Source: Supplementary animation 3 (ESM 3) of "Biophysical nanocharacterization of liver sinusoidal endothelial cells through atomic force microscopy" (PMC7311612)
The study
A review with some new data on using atomic force microscopy (AFM) to follow the shape, pores (fenestrae) and mechanical properties of living liver sinusoidal endothelial cells (LSECs) in culture.

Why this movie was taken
To trace morphology and elasticity together in a group of about five live primary LSECs (species not stated for this movie, probably mouse). There is no fluorescent marker; a tip presses the cells at every pixel (quantitative imaging mode). Left panel: topography, colour scale 0 to 2.75 µm. Right panel: calculated Young's modulus of the same field, 0 to 50 kPa, brighter meaning stiffer. The cells are in culture medium for the first 3 h; then 1.9 µM antimycin A, an inhibitor of mitochondrial energy production, is added. Between images, elasticity was also probed separately over the nuclei. Field 45 × 55 µm, 300 × 367 pixels; scale bar 10 µm. The printed clock runs from 0 min to 4 h 45 min.

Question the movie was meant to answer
Do the shape and elasticity of the cells change over time, without stimulation and after antimycin A, and if so, where in the cell?

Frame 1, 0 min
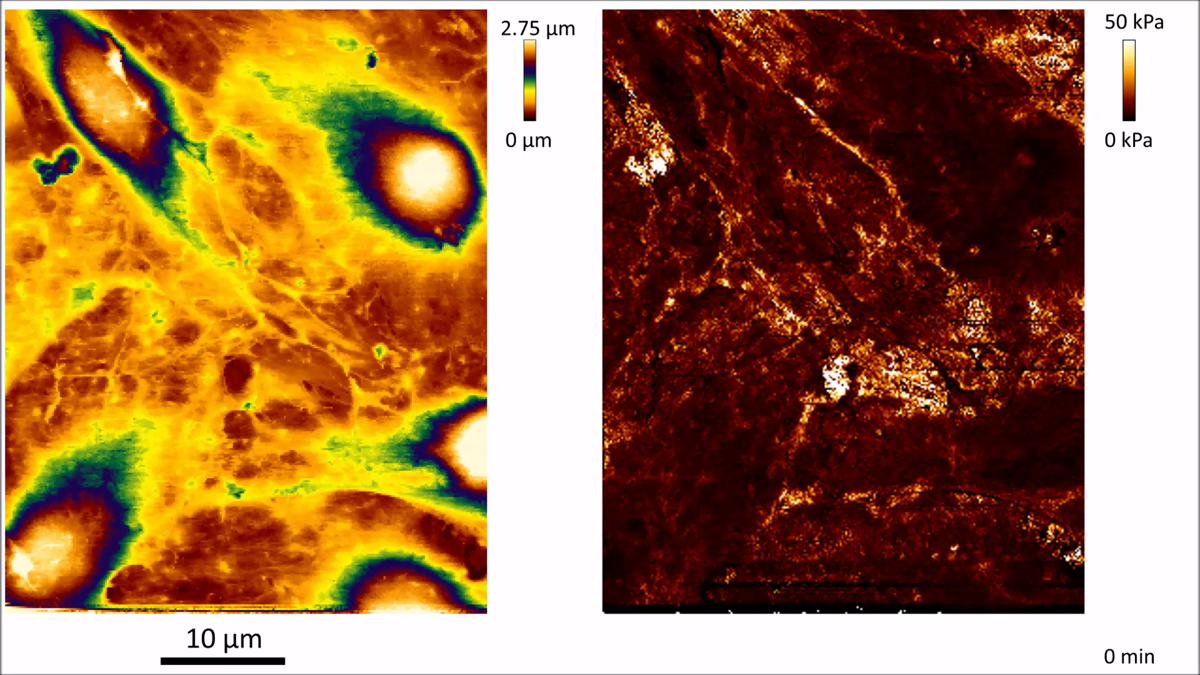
Liver sinusoidal endothelial cells line the liver's smallest vessels, and their flattened cytoplasm is pierced by fenestrae, open pores of roughly 50 to 300 nm, often grouped in sieve plates, that let solutes and small lipoproteins reach hepatocytes. An actin and spectrin skeleton supports these pores, and actomyosin sets tension in the cell. Both depend on ATP, so antimycin A, which blocks mitochondrial complex III, will test whether energy supply maintains shape and stiffness; in rat LSECs it has been reported to cause loss of fenestrae.

At this unstimulated starting point the cells are well spread and in contact. Five perinuclear domes, some cut off by the field edge, rise from a thin sheet of cytoplasm containing still thinner patches, probably sieve plates; at about 150 nm per pixel, most single pores cannot be judged.

The domes and much of the sheet are soft, whereas narrow stiff strands, some following raised ridges, run along cell margins, probably cortical actin bundles or overlapping borders. The stiffest central patch coincides with a deep depression, probably a gap exposing the dish. Its thin, stiff neighbour may likewise owe part of its modulus to the rigid support beneath. This single frame cannot yet show dynamics.

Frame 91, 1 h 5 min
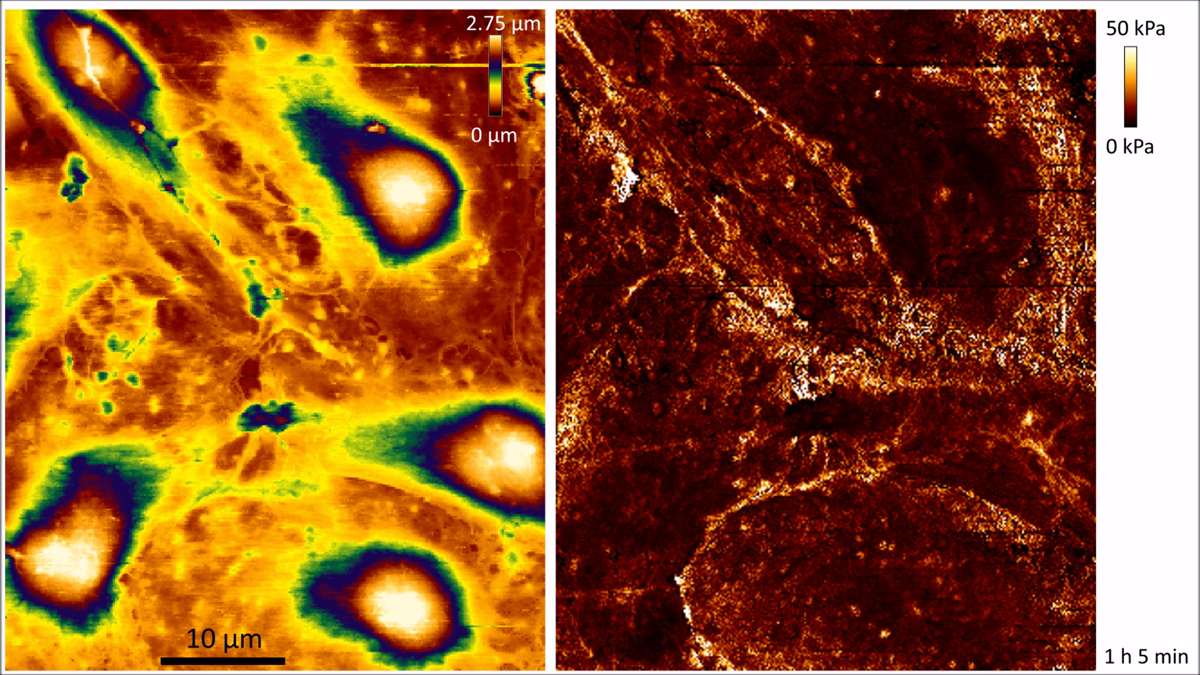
Still in plain medium, these LSECs are remodelling while staying spread and in contact, so the resting monolayer is dynamic. The elongated cell's nuclear dome has slid about 2.5 µm outward along its long axis, while the dome beside it has moved about 2 µm toward the centre and tapers more into a teardrop. Actomyosin tension and adhesion turnover probably drive this. The domes that were cut off before look fuller mainly because the scanned area is larger, but a sixth raised cell body is newly rising at the left edge.

The thin sheet has also been reworked. The broad thin patch near the lowest cell is now higher (about 0.4 to 0.6 µm) and more even, probably through cytoplasm flowing in or neighbours overlapping. The central depression and its stiff spot are smaller, consistent with a partly closing gap. That lowest cell's margin now forms a more continuous stiff arc around a soft interior, suggesting cortical actin reinforcement, whereas wide stiff zones over thin cytoplasm may still reflect the dish beneath. A new tall, very soft clump near the centre could be a bleb, the tip of a process or loosely attached material. Repeated tip contact may contribute, but antimycin cannot.

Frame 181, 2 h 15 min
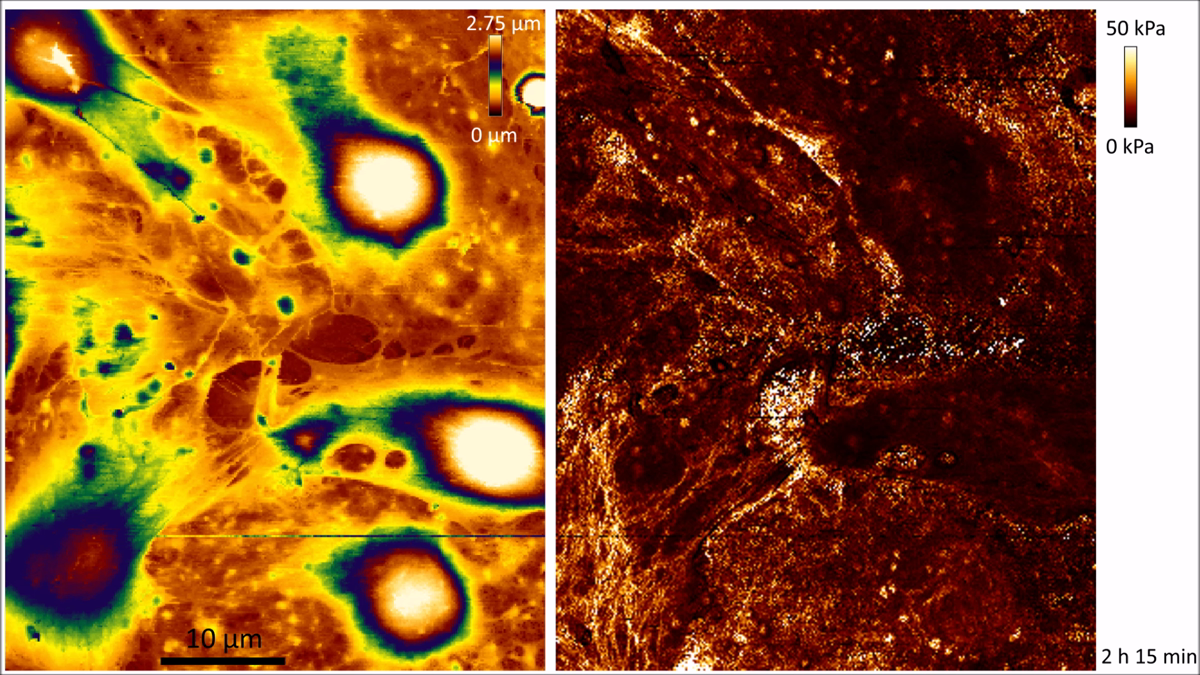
Still without antimycin, the LSEC sheet is redistributing tension: it opens at the centre while the lower-left cell flattens and stiffens. That cell's dome has dropped from the top of the scale (about 2.7 µm) to about 2 µm, and stiff, nearly parallel fibres now run across the dome itself, raising the cell body's median modulus from about 5 to 13 kPa. They are probably stress fibres, seen in a minority of cultured LSECs (PMC5554186), pressing the cell down; they may also have become easier to feel as it flattened. So a perinuclear region can stiffen without any drug.

Smooth-edged, rounded openings, the largest about 6 to 7 µm long, now lie where the cells met, with fine strands between them. They far exceed fenestrae, so they are intercellular gaps or holes in thin cytoplasm. The left one reads stiff in places, probably the dish; the largest reads erratically, mostly low with scattered saturated points, so it does not show what lies beneath. The partial closure at 1 h 5 min was therefore temporary.

The teardrop-shaped dome has rounded up and grown taller yet remains soft. The right-hand cell's raised process now extends about 8 µm farther toward the centre, ending in a thick, very soft tip near where the clump stood, so the clump may have belonged to it. Repeated probing could contribute.

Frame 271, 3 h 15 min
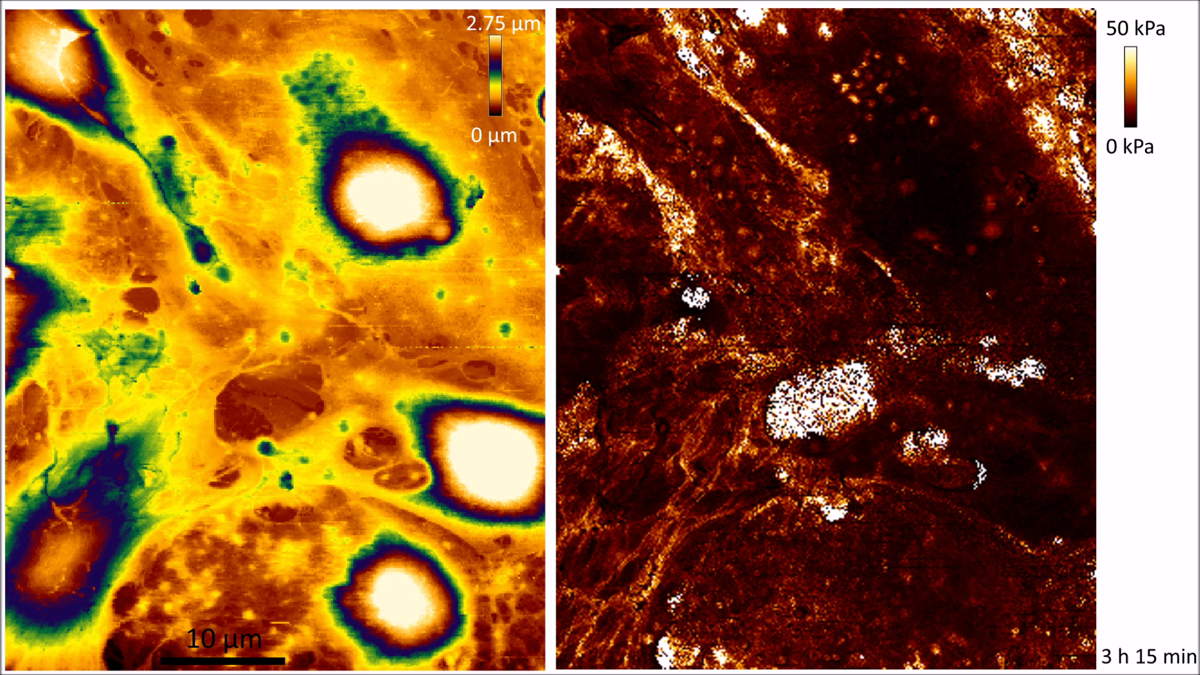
The LSECs keep pulling against one another, so the sheet opens in some places and heals in others. Antimycin A was due at 3 h, so these cells have had at most about 15 minutes of exposure. Most of this change could predate it, and no drug effect can be isolated.

The largest opening has been covered again by a sheet about 0.5 µm high that reads soft, so micrometre-sized holes can reseal within an hour, as reported in untreated LSECs elsewhere (PMC5554186). The left opening has instead widened past most of its bridging strands into one angular gap about 8.5 by 5 µm, whose near-saturated modulus probably comes from the dish. The right-hand cell's raised process has withdrawn or flattened by about 10 µm toward its body, while openings along that cell have enlarged. Thin patches beside the upper-left cell's process have largely filled as that process narrowed, probably by cytoplasm spreading from neighbours, and the sixth cell body at the left edge stands taller.

The lower-left cell has risen to about 2.4 µm and elongated toward the centre as its modulus fell to about 8 kPa, so its flattening and stiffening were largely temporary. Fewer stiff parallel fibres now cross it, at a more oblique angle, probably actin bundles still carrying tension. The domes are soft, and the lowest cell's sheet looks more mottled.

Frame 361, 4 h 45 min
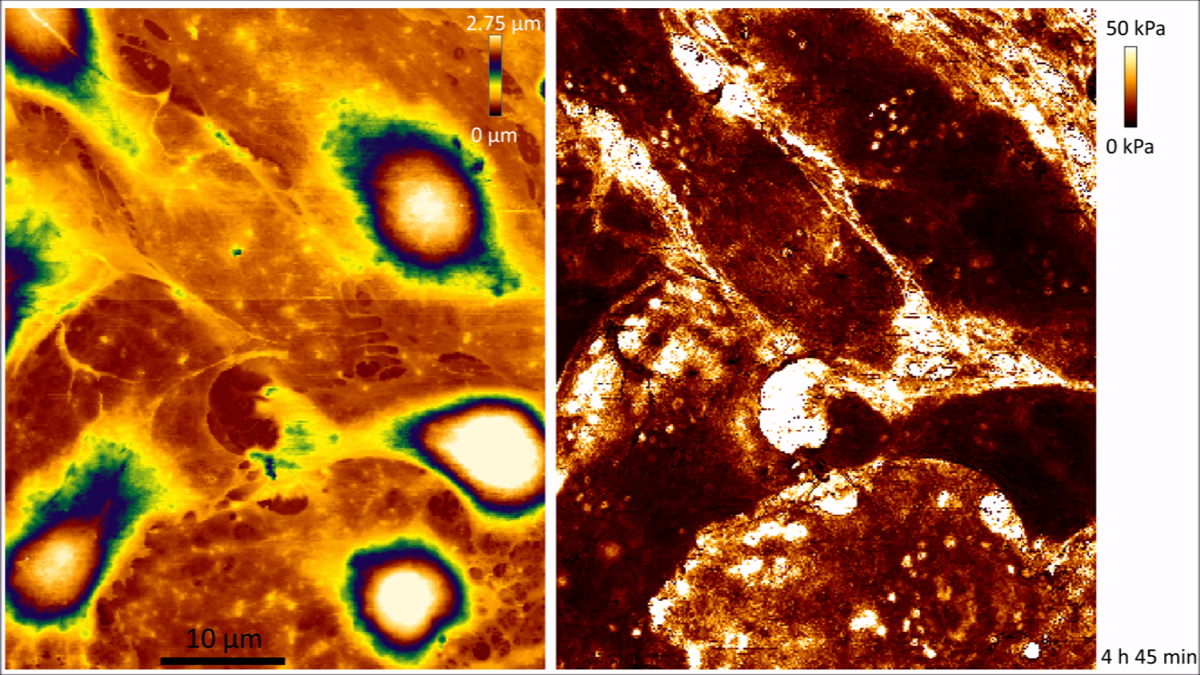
The LSECs now divide into stiff borders and thin regions around mostly soft cell bodies, the clearest mechanical change so far and a plausible response to about 1 h 45 min of antimycin A. Pixels above 25 kPa have risen from 2-5% of the field earlier to about 18%. Continuous stiff bands trace several borders, and stiff patches spread across the lowest cell's sheet and the thinned cytoplasm left of centre. Thinning over the dish probably adds stiffness, but sheet of similar apparent height reads about twice as stiff as before, and the lowest cell's dome has also roughly doubled, to about 10 kPa, while the other domes stay at about 2 to 5 kPa. That patchiness argues against a uniform tip change. Mitochondrial oxidants are one candidate: rotenone and peroxide stiffened an actin-rich cortex in cancer cells (PMC12342840).

The fibres across the lower-left cell have vanished, its dome is back near 2.7 µm and its modulus near 5 kPa, suggesting bundle disassembly or lost tension. The upper-right dome is lower, and the upper-left cell's tall process has flattened.

Movement has not stopped: a soft process from the right-hand cell now covers one side of the central gap, leaving a crescent, yet the gap's area is unchanged because it widened elsewhere. Ladder-like openings appear above that cell. Without an untreated late control, earlier remodelling and repeated probing remain alternatives.

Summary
Liver sinusoidal endothelial cells form a thin sheet whose actin, spectrin and adhesions balance tension while its pores allow exchange with hepatocytes. Here that balance kept shifting, even without a drug. At 0 min the cells were spread and touching, with soft perinuclear domes and stiff strands along margins. By 1 h 5 min two domes had moved 2 to 3 µm and the lowest cell had a stiff marginal arc. At 2 h 15 min micrometre-sized openings appeared centrally, while the lower-left cell flattened to about 2 µm as stiff fibres, probably actin bundles, crossed it and its modulus rose from about 5 to 13 kPa. At 3 h 15 min, shortly after antimycin A was due, the largest opening had resealed, a neighbouring one had widened into a single gap, and the flattened cell was rising and softening. By 4 h 45 min the borders and thin sheets read much stiffer, the lower-left cell had regained its height and softness without the fibres, and a soft process covered one side of the central gap. The sheet persisted, although single fenestrae could not be judged reliably.

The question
The movie answers this partly. Shape clearly changes without stimulation: the 0 min, 1 h 5 min and 2 h 15 min frames show moving domes, a flattening cell and opening gaps. Elasticity also changes before the drug, but locally, along margins and across the flattened lower-left cell body. The strongest modulus change is at 4 h 45 min, about 1 h 45 min into antimycin A, in borders and thin cytoplasm: about 18% of the field exceeds 25 kPa, against 2-5% earlier. Most domes remain soft there, but the lowest cell's dome roughly doubles, to about 10 kPa, so the response differs between cells; the separate nuclear measurements are not shown. Antimycin A is a plausible cause, but there is no untreated late control and the cells were already remodelling. The rigid dish inflates modulus where cytoplasm thins, although sheet of similar apparent height also reads about twice as stiff.

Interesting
First, the lower-left cell flattens and stiffens by 2 h 15 min, then regains height and softens by 3 h 15 min and 4 h 45 min, while fibres across it appear, rotate and vanish. Actomyosin bundles might temporarily compress the perinuclear region. The height and modulus changes are clear, the cause uncertain. Live actin labelling with myosin inhibition would test it.

Second, clusters of round, submicrometre to micrometre stiff spots sit near the upper-right dome and around the lowest cell's nucleus. They are already visible at 2 h 15 min, before the drug, and stand out more strongly by 4 h 45 min. They could be lipid droplets or lysosomes beneath the membrane, or surface particles. I am confident of the spots, not their identity. Correlative AFM with lipid and lysosome dyes would distinguish these.

Third, a soft process enters the central gap by 4 h 45 min despite antimycin A. Glycolytic ATP may suffice for protrusion: in podocytes antimycin left lamellipodia and cortical ATP intact (PMC4683464). Passive spreading is possible; confidence is low. Faster imaging with ATP sensors, with and without glycolysis inhibition, would test this.

